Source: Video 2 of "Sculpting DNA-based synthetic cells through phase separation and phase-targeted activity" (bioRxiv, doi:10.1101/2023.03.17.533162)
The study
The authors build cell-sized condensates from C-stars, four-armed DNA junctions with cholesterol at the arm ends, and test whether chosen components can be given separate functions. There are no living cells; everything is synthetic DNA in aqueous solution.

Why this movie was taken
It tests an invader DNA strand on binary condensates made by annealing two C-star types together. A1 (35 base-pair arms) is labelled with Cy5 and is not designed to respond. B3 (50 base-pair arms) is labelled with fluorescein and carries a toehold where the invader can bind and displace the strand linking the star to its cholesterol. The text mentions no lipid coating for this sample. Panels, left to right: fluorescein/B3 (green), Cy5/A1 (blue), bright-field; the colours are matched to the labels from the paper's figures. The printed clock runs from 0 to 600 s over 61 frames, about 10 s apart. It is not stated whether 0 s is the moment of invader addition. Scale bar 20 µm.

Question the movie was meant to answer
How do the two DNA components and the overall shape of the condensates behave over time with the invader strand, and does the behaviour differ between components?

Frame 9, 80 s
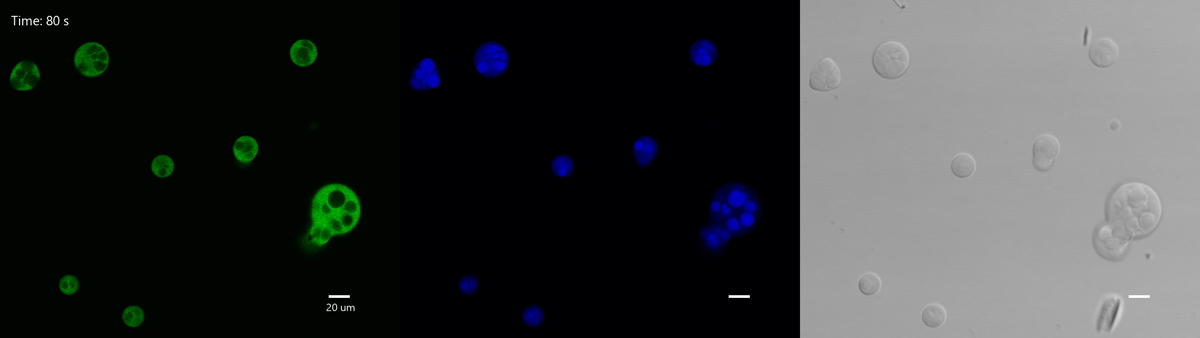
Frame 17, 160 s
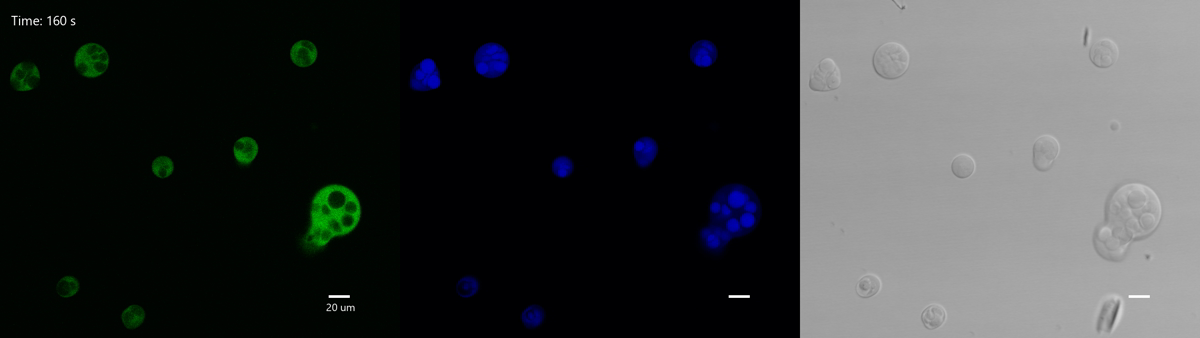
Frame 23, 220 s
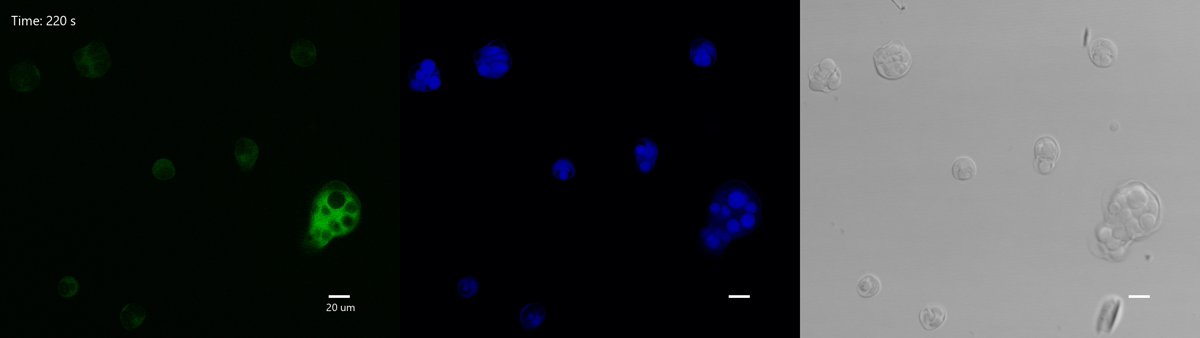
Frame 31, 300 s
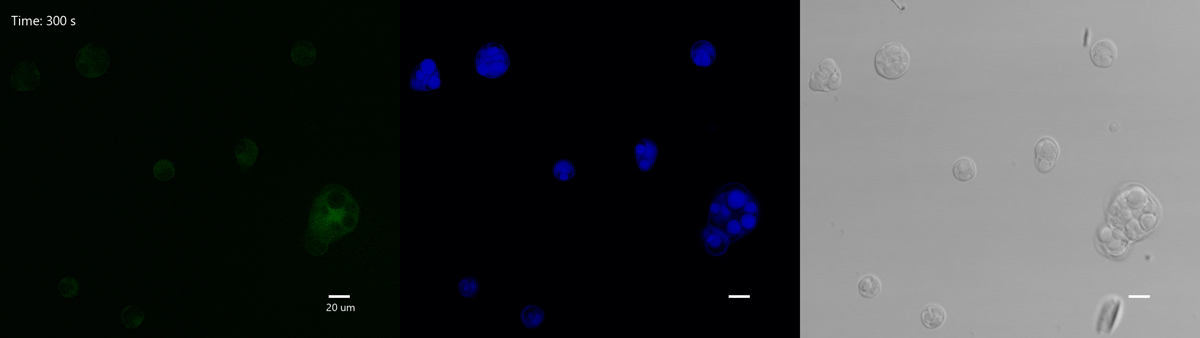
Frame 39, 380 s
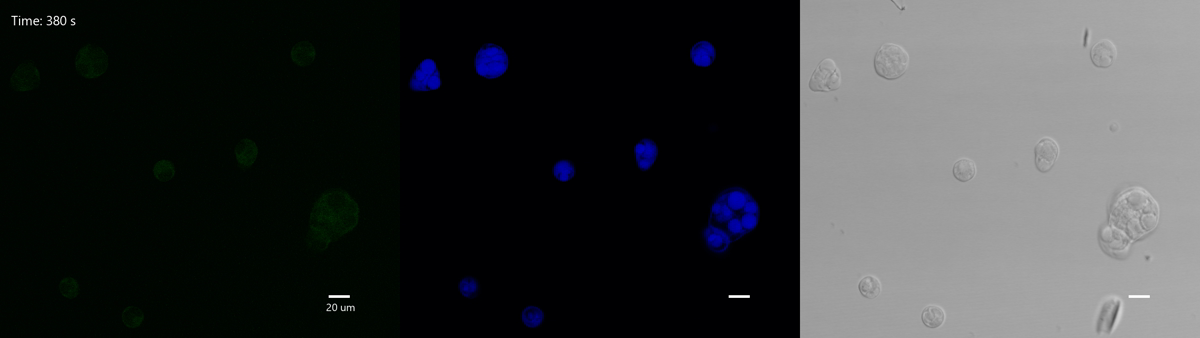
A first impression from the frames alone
B3 loss turns condensates into transient capsules: a thin A1-bearing skin lifts off the A1 core, then settles back onto it. A plain etching model predicts that B3 dissolves and leaves bare A1 domains. Instead, a thin Cy5-positive skin appears around a Cy5-poor gap as B3 fails. In the upper-left edge condensate the skin is clear at about 170 s, still separated at 240-250 s and no longer distinct from the A1 core by about 270-300 s. Similar skins border the blisters of the smallest condensates and the cap of the largest. A1 stars mixed into the B3 phase must therefore stay connected, or gather, as a surface sheet that stretches and then retracts. Inference: the skin is a weak A1 gel enriched at the original surface, or A1 stars crosslinked with cholesterol strands stripped from B3. Either would be an unplanned route to a hollow compartment without a lipid coating.

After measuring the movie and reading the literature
Etched DNA droplets balloon briefly inside leftover skin
When one DNA component of a two-part droplet is dissolved, a thin sheet of the other component swells away from the cores, usually for a few minutes, and then shrinks back onto them; the paper already reports the leftover material and its collapse, but I did not find the outward ballooning or sharp skin described.

What is untested comes first: osmotic pressure, permeability and closure of the skin cannot be tested in this single-plane movie, and only three of eight condensates were profiled.

The droplets contain A1, which should not respond, and B3, which falls apart with the invader. The first reader saw a thin A1-bearing skin lift off the A1 cores and settle back.

That is real. In 3 of 3 profiled condensates a separate Cy5 peak moves out and later merges with the core. In the upper-left edge condensate it appears at 170 s, is farthest out at 180 s and is gone by about 300 s. In the tail of the largest it lasts from 240 to 390 s, and in a small lower-left one from about 150 to beyond 450 s. Four more condensates show a rim or gap by eye; one is unclear. Outlines swell clearly, by 14-45%, in 6 of 8; two rise only 6-7%. Each swells near its own B3 loss, so drift cannot be the cause. The same sample type without etching shows no detached rim.

The best explanation is incomplete demixing. The B3 phase contains some A1, which stays as a sparse connected network when B3 is cut and then collapses onto the cores. That freed B3 stars inflate it osmotically is inference. Fluorescein does fill the gap early, but it is already falling while the skin moves out, and in the lower-left case the skin stays detached long after it is gone. Relaxation of the network without trapped stars remains possible. The reader's two mechanisms, a surface already rich in A1 and crosslinking by stripped cholesterol strands, have no positive evidence. Cy5 in the measured sector does not rise in two of three cases but does in one. A fixed amount of A1 on a shrinking skin fits only one of three.

Much of this is in the paper. The text says low-density A1 material left by etching coalesces with the cores and names this movie as similar. Fig. S1 calls it a mesh that collapses onto the cores. Fig. 1f at 120 s shows a thin Cy5 outline. Osmotic bubbles are described for lipid-coated condensates, and swelling of the residual mesh during transcription. The nearest outside result, swelling by trapped fragments in enzyme-cut nanostar droplets, is established.

What I did not find reported is the outward swelling of uncoated condensates during etching and the sharp skin over an A1-poor gap. That is a modest refinement from one movie. A z-stack during swelling with dextrans of several sizes would show whether the skin is a closed capsule.

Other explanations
1. Out-of-focus A1 or blur (about 4%). Against: separate moving peak, contrast 3-9 in 3 of 3 profiles. The bright-field match is good in 2 of 3 and poor in lower-left 2. The two-lobed condensate changes focus at about 190 s, so its area rise may be partly focus.
2. Stage drift or common focus change (about 3%). Against: peaks at 150-230 s follow each droplet.
3. A1 crosslinked by cholesterol strands stripped from B3 (about 10%, untested; no dye on that strand). Sector Cy5 falls in the edge condensate (4,772 to 3,345 by 240 s) and does not rise in the tail (7,648; later 6,706-7,729), but rises in lower-left 2 (2,474 to 3,999), where dispersal of core material into the sector is a guess. These sums neither require nor exclude crosslinking.
4. Surface already enriched in A1 (about 10%). Not seen in SI video 1, but a layer below resolution is not excluded.
5. Relaxation or swelling of the weakened network itself without trapped stars (about 25%). Fits lower-left 2, where the skin outlasts gap fluorescein; not separable here.
6. A1 swept outward as the gap grows, which may be why the residue is a sheet (compatible with the best explanation; untested).

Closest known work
Nearest: source preprint 10.1101/2023.03.17.533162 (no PMC id; opened): same material and movie, same leftover A1 and collapse. Left as new: the outward swelling (clear in 6 of 8) and the sharp skin over an A1-poor gap (3 of 3 profiled).
PMC10275875 (passages opened): enzyme-cut nanostar droplets swell as trapped fragments inflate vacuoles, then burst. Same: osmotic inflation of a DNA network. Differs: one component, internal vacuoles that pop, no unresponsive skin that retracts.
PMC11583213 (passages opened): shell-targeted enzyme action; the network itself is unchanged.
PMC13220298 (opening only): free-standing DNA shells templated on lipid vesicles.
PMC10870063 (opening only): protein coacervate to vesicle-like compartment.

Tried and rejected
Blur, drift and common focus change judged unlikely from ray profiles and unsynchronised timing. Conserved A1 in a shrinking skin: peak x radius squared stays within about 22% in the edge condensate from 180 s (lower at 170 s), holds in the tail only until about 330 s and then halves, and falls about threefold in lower-left 2; so 1 of 3 fits throughout and the claim is dropped. Recruitment of new A1 by sector sums: mixed, 2 of 3 without a rise, 1 of 3 with. Pre-existing A1-rich surface: not seen, limited test. First tail profile used a wrong centre and was discarded, redone in a check. First crops missed some targets, redone in a check. Not run: profiles of the other five condensates and the same ray test on SI video 1.

